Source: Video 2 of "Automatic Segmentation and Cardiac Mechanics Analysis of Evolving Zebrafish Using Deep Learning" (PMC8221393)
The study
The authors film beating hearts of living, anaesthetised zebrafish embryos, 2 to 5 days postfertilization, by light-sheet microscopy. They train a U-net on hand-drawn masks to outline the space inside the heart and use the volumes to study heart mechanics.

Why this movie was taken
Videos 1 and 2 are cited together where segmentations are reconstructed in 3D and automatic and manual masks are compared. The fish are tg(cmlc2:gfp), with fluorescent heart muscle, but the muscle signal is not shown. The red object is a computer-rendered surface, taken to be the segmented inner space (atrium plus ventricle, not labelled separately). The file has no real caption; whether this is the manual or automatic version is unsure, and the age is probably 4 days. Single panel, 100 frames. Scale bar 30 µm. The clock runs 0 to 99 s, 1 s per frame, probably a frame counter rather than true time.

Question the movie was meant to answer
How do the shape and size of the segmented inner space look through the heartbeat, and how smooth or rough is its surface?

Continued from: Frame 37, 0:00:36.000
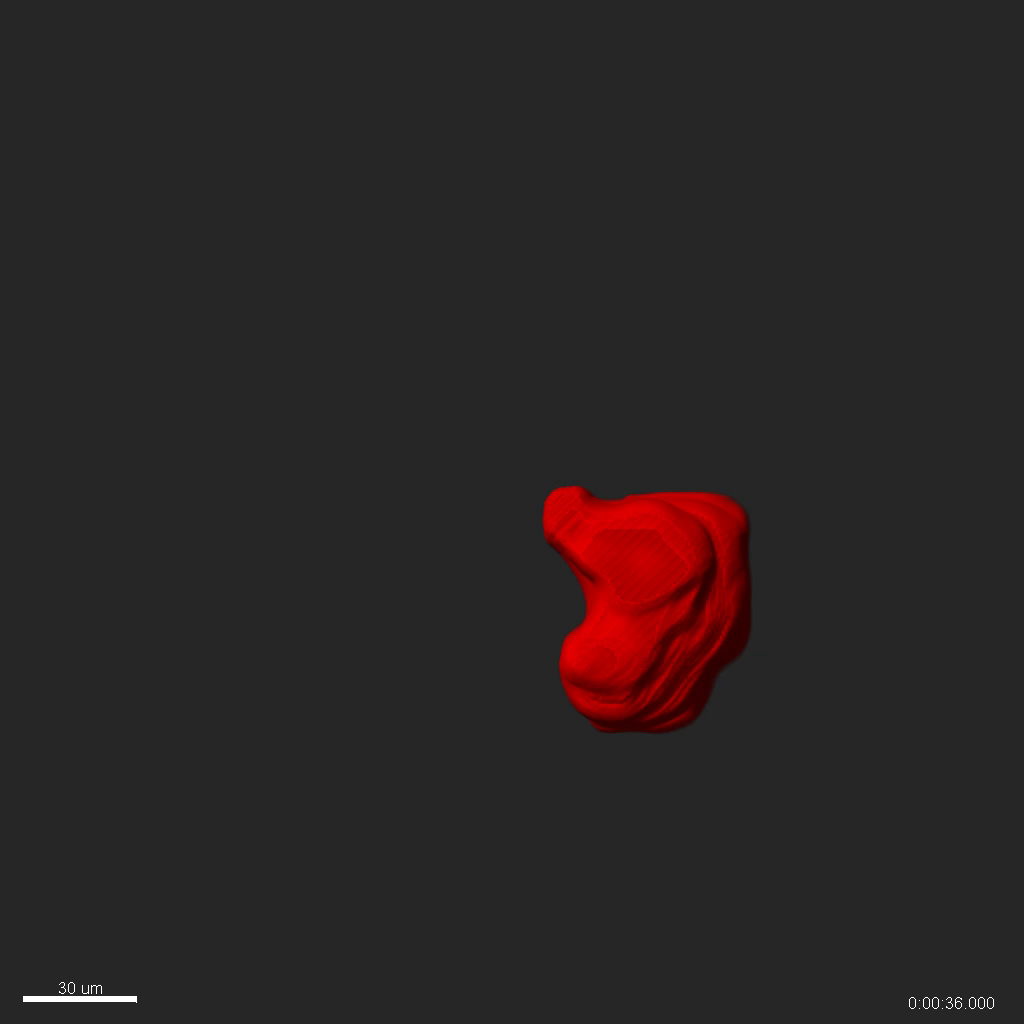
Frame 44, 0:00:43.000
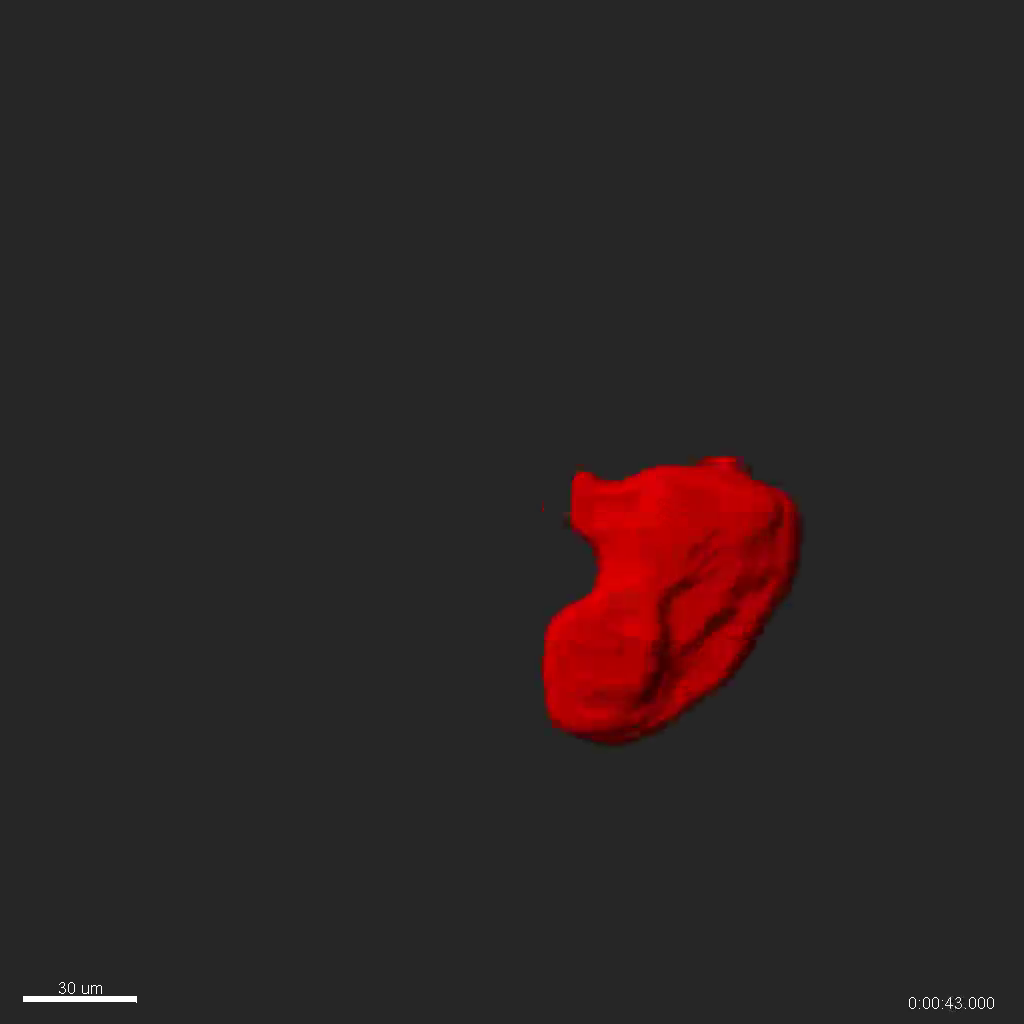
The ventricle finishes ejecting and starts refilling: myocytes have probably relaxed, letting the wall yield to incoming blood. The cavity still shrinks until about clock 38 to 39, reaching roughly 59 by 51 µm, close to its first-beat minimum. It is already widening at clock 40 and reaches about 73 by 68 µm by clock 43. In Video 3 the atrium stays near its largest outline until clock 42, so it is full when this early refilling begins.

The order repeats the first beat: the outer shoulder spreads first while the lower outer flank stays drawn in, giving a slanted shape, then the lower lobe fills. This suggests a regional sequence of relaxation or inflow. Successive minima lie about 33 clock steps apart, with filling taking longer than emptying.

The shoulder knob returns at clock 42, at nearly the same phase as before. That makes haphazard mask inclusion less likely. It is probably blood space at the outflow end, coming back into the outline as the base of the ventricle rises, though a repeatable mask error remains possible. The fine grooves give way to two long clefts, consistent with infolded wall or lasting relief, but blur limits this.

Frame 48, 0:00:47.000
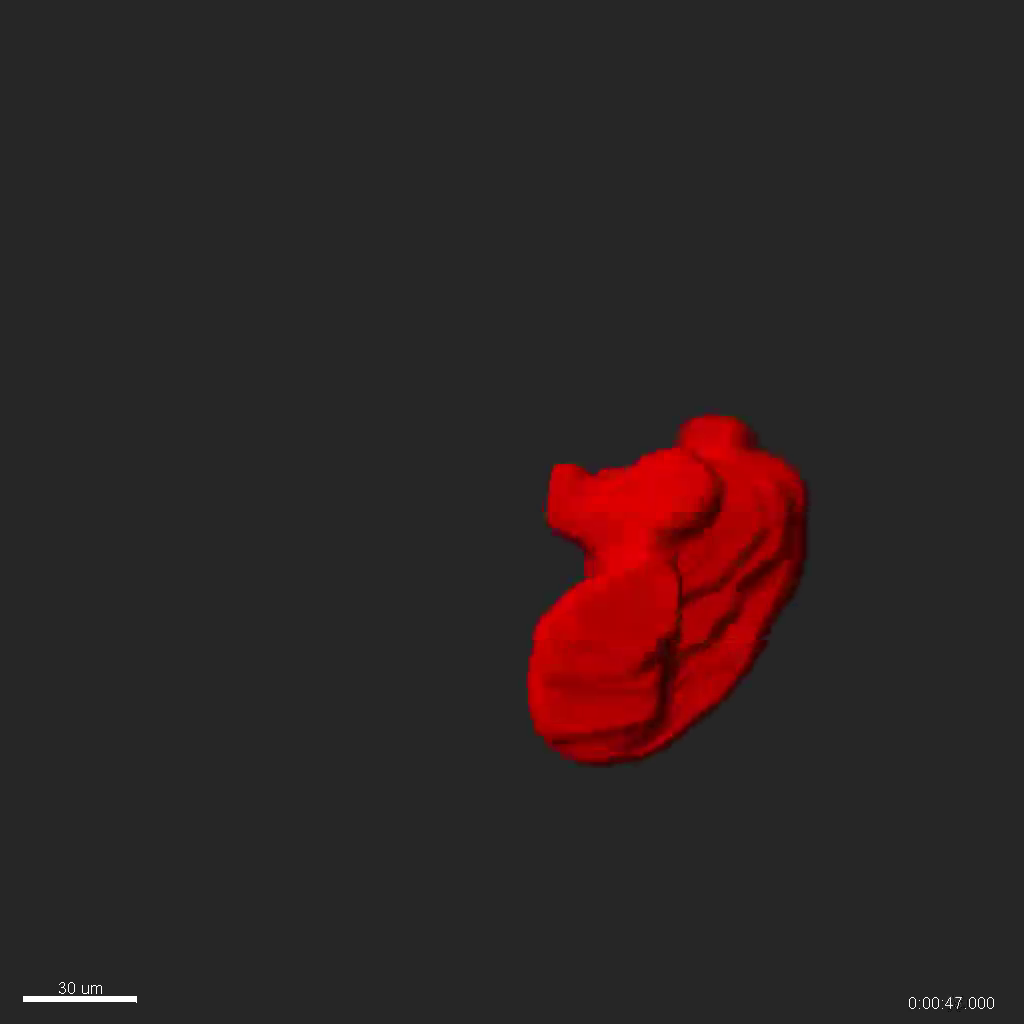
The ventricle is still filling rapidly, probably because relaxed myocytes let the wall yield to incoming blood. Width grows from about 67 to 74 µm and length without the knob from about 73 to 83 µm. The lower lobe's inner flank and free end expand most, while the outer wall hardly moves, so filling remains uneven. The atrial outline in Video 3 has begun to shrink, falling by about 8%, which fits blood moving from one chamber to the other.

The knob is only a low nub at clock 43, then becomes a narrow-necked knob by clock 45 and broadens. Next to the waist, a rounded lobe appears at clock 45 and spreads over the upper body by clock 47. Both recur near their first-beat phases, which favours blood entering the same regions each cycle. The knob lies at the probable outflow end, away from the AV projection, so it is unlikely to be the inlet. The lower lobe's flat, sharp-edged face also returns, so repeatable mask truncation may shape these features.

The oblique clefts persist and sharpen instead of opening, so lasting wall relief such as trabeculae remains plausible.

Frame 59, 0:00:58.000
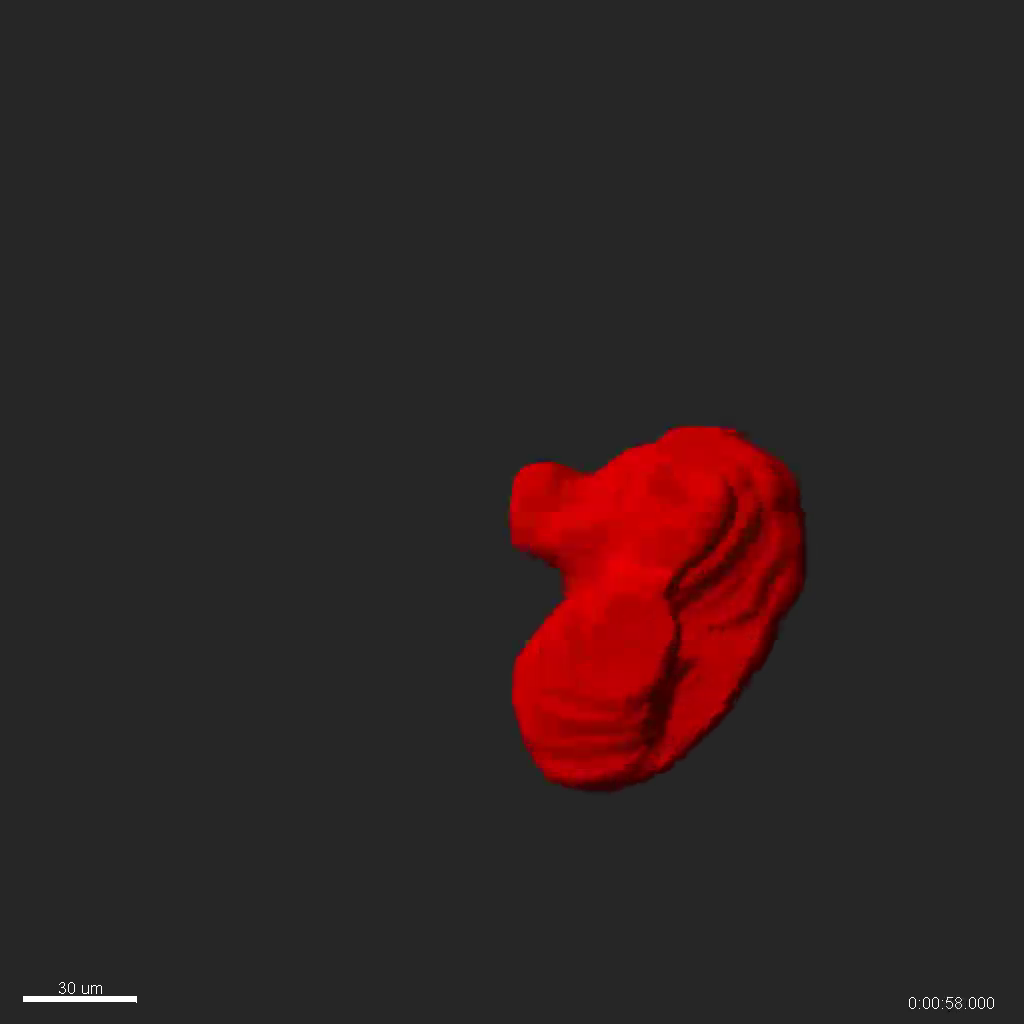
The ventricle passes through slow mid-diastolic filling and into a second filling surge. Its outlined area grows only about 5% from clock 47 to 55, then about 11% more by clock 58. The lower lobe's free end extends about 7 µm and its inner flank about 4 µm during the slow phase and little after it, while the outer wall barely moves. The late gain is mainly in the upper body beside the AV projection, as at the same phase of the first beat. The atrial outline in Video 3 falls by a fifth over the interval, so atrial emptying probably supplies the blood, and atrial contraction is a likely cause of the surge. The cavity is then about 78 µm wide and, without the knob, roughly 93 µm long.

The knob flattens around clock 51 to 54 and returns as a low cap that merges into the shoulder's crest, near its first-beat phases. The AV projection reaches farther at clock 49, retracts, then lengthens by about 6 to 8 µm by clock 58. Blood distending the inlet would fit the later extension, but single-step jumps suggest that the mask's division between the chambers also shifts.

The recess does not simply smooth with filling: curved terraces sharpen alongside the upper lobe. Wall relief is possible, but slice steps fit their parallel spacing.

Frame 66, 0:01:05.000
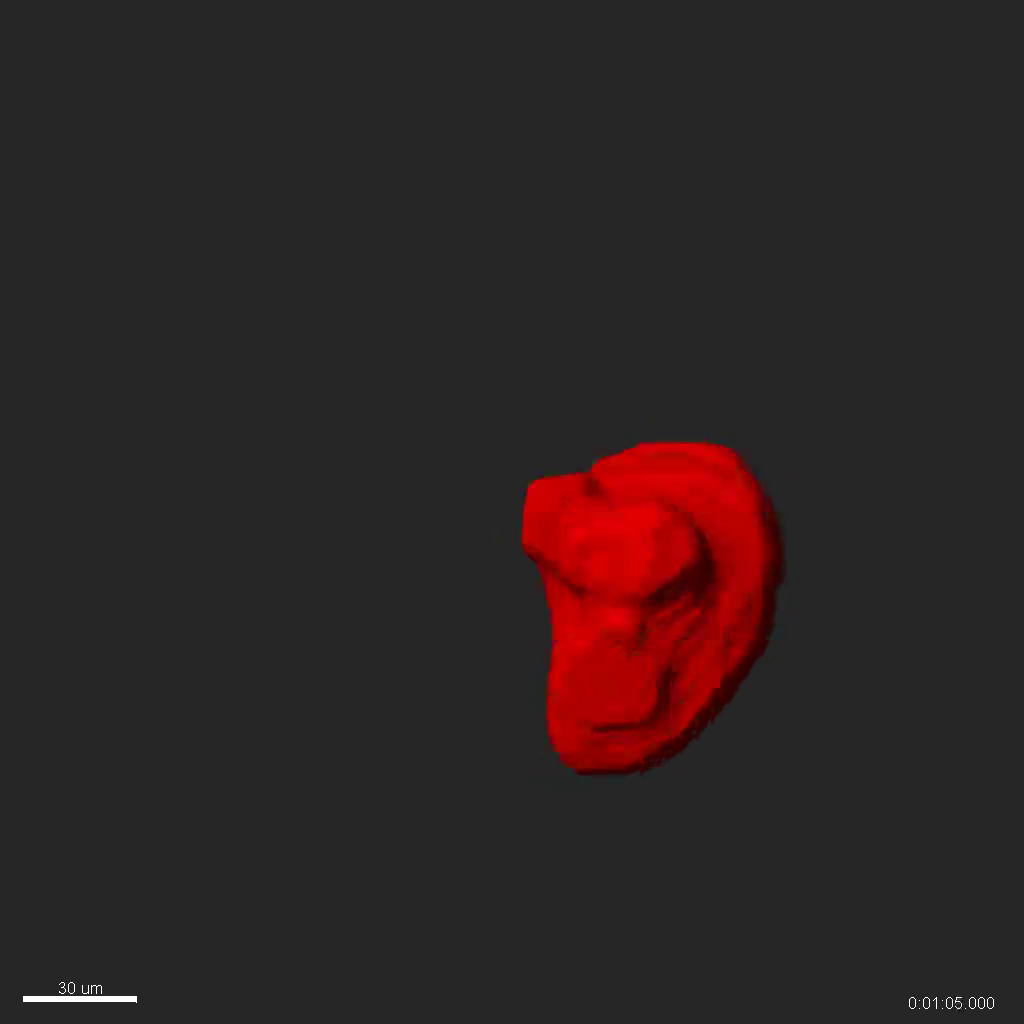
The ventricle completes its late filling and enters its third systole. Its outlined area grows about 6% more to a peak at clock 61, while the atrial outline in Video 3 drops by about a fifth, as expected if the contracting atrium delivers a last volume. Shortening ventricular myocytes then probably squeeze the cavity in girth first and in length after: the main body narrows from about 78 to 62 µm as the lower lobe's inner flank retreats roughly 9 µm and the outer wall about 5 to 6 µm. Length holds until about clock 63, then falls to about 88 µm as both ends draw in. Narrowing begins about 33 clock steps after the previous onset, and the atrium re-expands as it does.

The AV projection retracts at clock 59, then broadens and reaches about 4 µm past its clock 58 position by clock 62 to 63 before withdrawing. An inlet filled by the atrium, and held distended as pressure begins to rise, could do this. The one-step retraction at clock 59 and the flat facets suggest that mask division contributes.

At the sharp frame at clock 60 the outer body is nearly smooth while grooves remain in the recess below the upper lobe, so relief differs by region.

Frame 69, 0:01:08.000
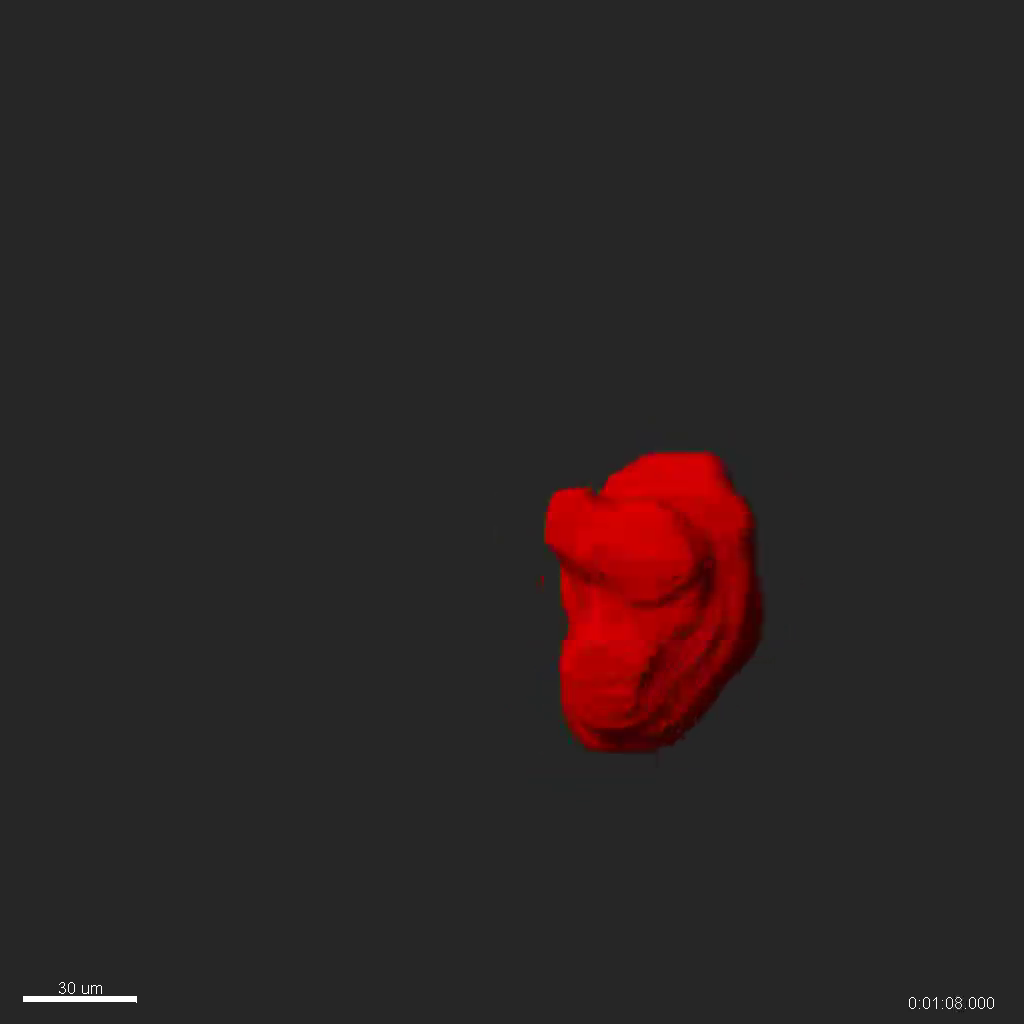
The ventricle is now deep in its third systole: shortening myocytes are probably drawing the wall in on both flanks and, increasingly, along the chamber's length. The main body narrows from about 62 to 53 µm, with the outer wall moving about 5 µm and the inner flank about 3 to 4 µm. Length barely changes at clock 66, then falls from about 88 to 79 µm. The lower lobe's free end withdraws first, and the outer shoulder drops mainly in the last step. The shoulder led in the previous systole, so that order does not reliably indicate activation sequence.

The AV projection retracts about 6 µm and thins from about 19 to 15 µm, again narrowing as ejection proceeds, which suits an inlet closing against backflow. The atrial outline in Video 3 grows by about 13% meanwhile, so the atrium is refilling. The lower flat face shrinks to a rounded disc and softens, as expected for a lumen leaving a cut-off plane.

Long grooves show along the outer body. Renewed infolding is possible, but slice steps still fit their parallel spacing.

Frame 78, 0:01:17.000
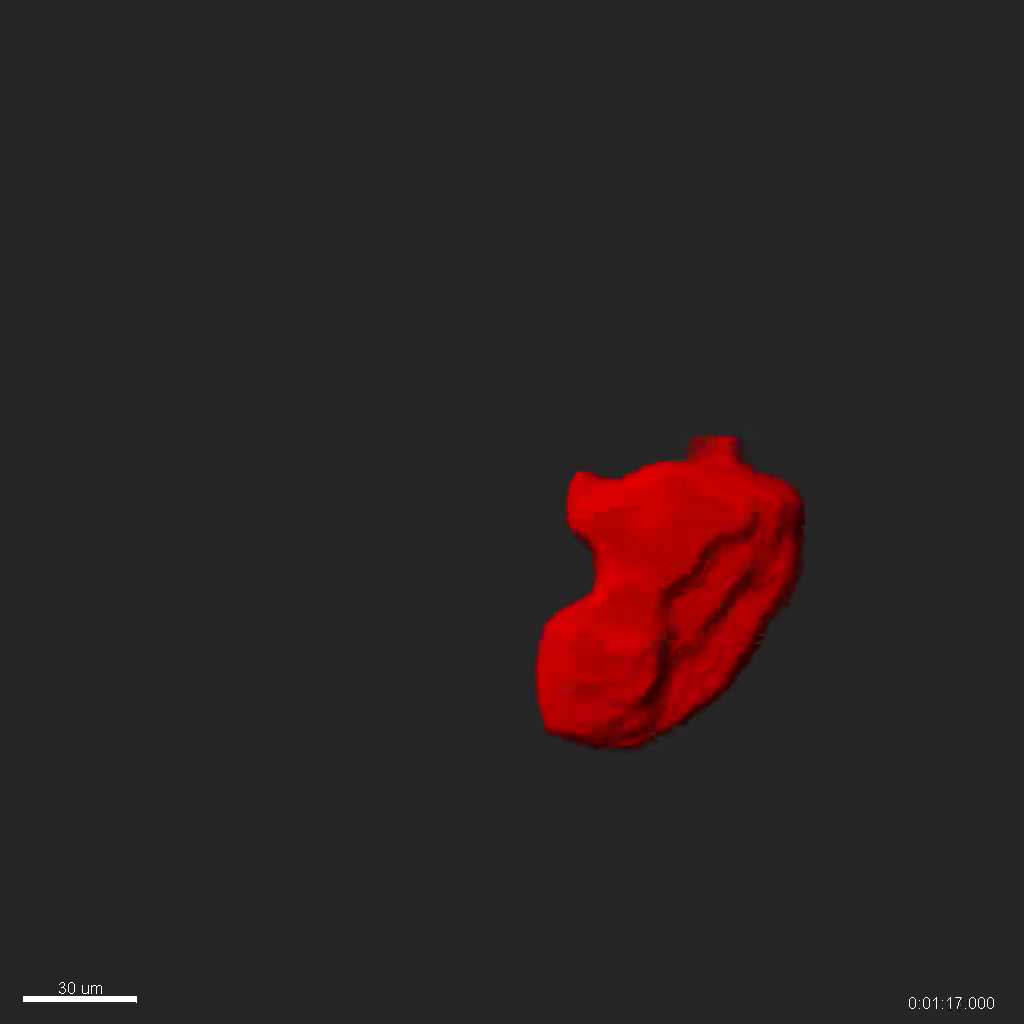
The ventricle completes its third ejection and begins refilling, probably because myocytes relax and the wall yields to incoming blood. Cavity length falls from about 79 to 68, 61 and finally 59 µm at clock 72, so emptying slows as before. This minimum comes about 33 clock steps after the last, at nearly the same size, so the beat is regular and end-systolic volume probably repeats closely. The atrial outline in Video 3 is largest at almost the same moment, as expected of alternating chambers.

Relaxation or inflow is again uneven. Between clock 72 and 74 the outer shoulder spreads about 10 µm, while the lower outer flank still draws in about 8 µm and its thin ledge disappears. Late local shortening could do this, as could wall displacement or a mask change. The lower lobe then fills, and the cavity reaches about 71 by 76 µm.

The shoulder knob reappears by clock 74 and grows, a third return near this phase. Its place across the base from the AV projection favours the outflow end, but repeatable mask error cannot be excluded. Two oblique clefts run through the refilling cavity, which could be wall relief, whereas the finely hatched flat faces at clock 72 fit mask slices.

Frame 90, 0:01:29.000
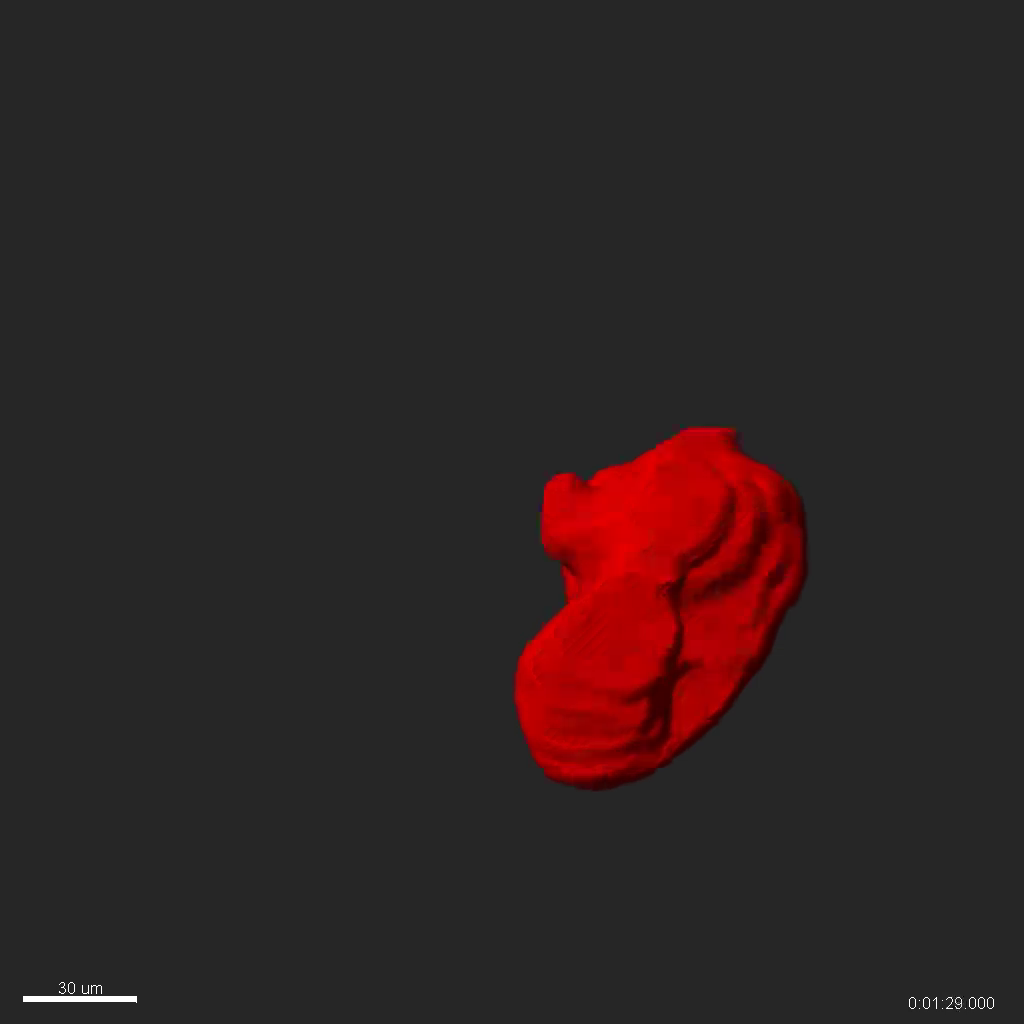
The ventricle completes its rapid third refilling and moves into slow filling, with relaxed myocytes probably letting the wall stretch. Its outlined area rises steeply until about clock 80, then gains only about 6% to clock 88 before starting to rise faster at clock 89. The cavity widens from about 71 to 77 µm and lengthens, without the cap, from about 76 to roughly 93 µm. The lower lobe's free end extends about 11 µm and its inner flank about 6 µm, while the outer wall moves only about 1 µm. The concave waist also fills out, so inflow again expands the inner side most. The AV projection reaches about 6 to 7 µm farther, mostly by clock 81 and again at clock 89. The atrial outline in Video 3 shrinks by about a quarter over the interval, consistent with blood crossing the AV canal.

The shoulder knob is tallest near clock 79, sinks into the crest by clock 83 and returns as a flat-topped cap. The rounded upper lobe stands out by clock 81. Both recur at matching phases.

The two oblique clefts give way to curved terraces by clock 85. Unfolding is possible, although the concentric, hatched steps on both lobes, seen when the picture sharpens at clock 84, point to mask slices.

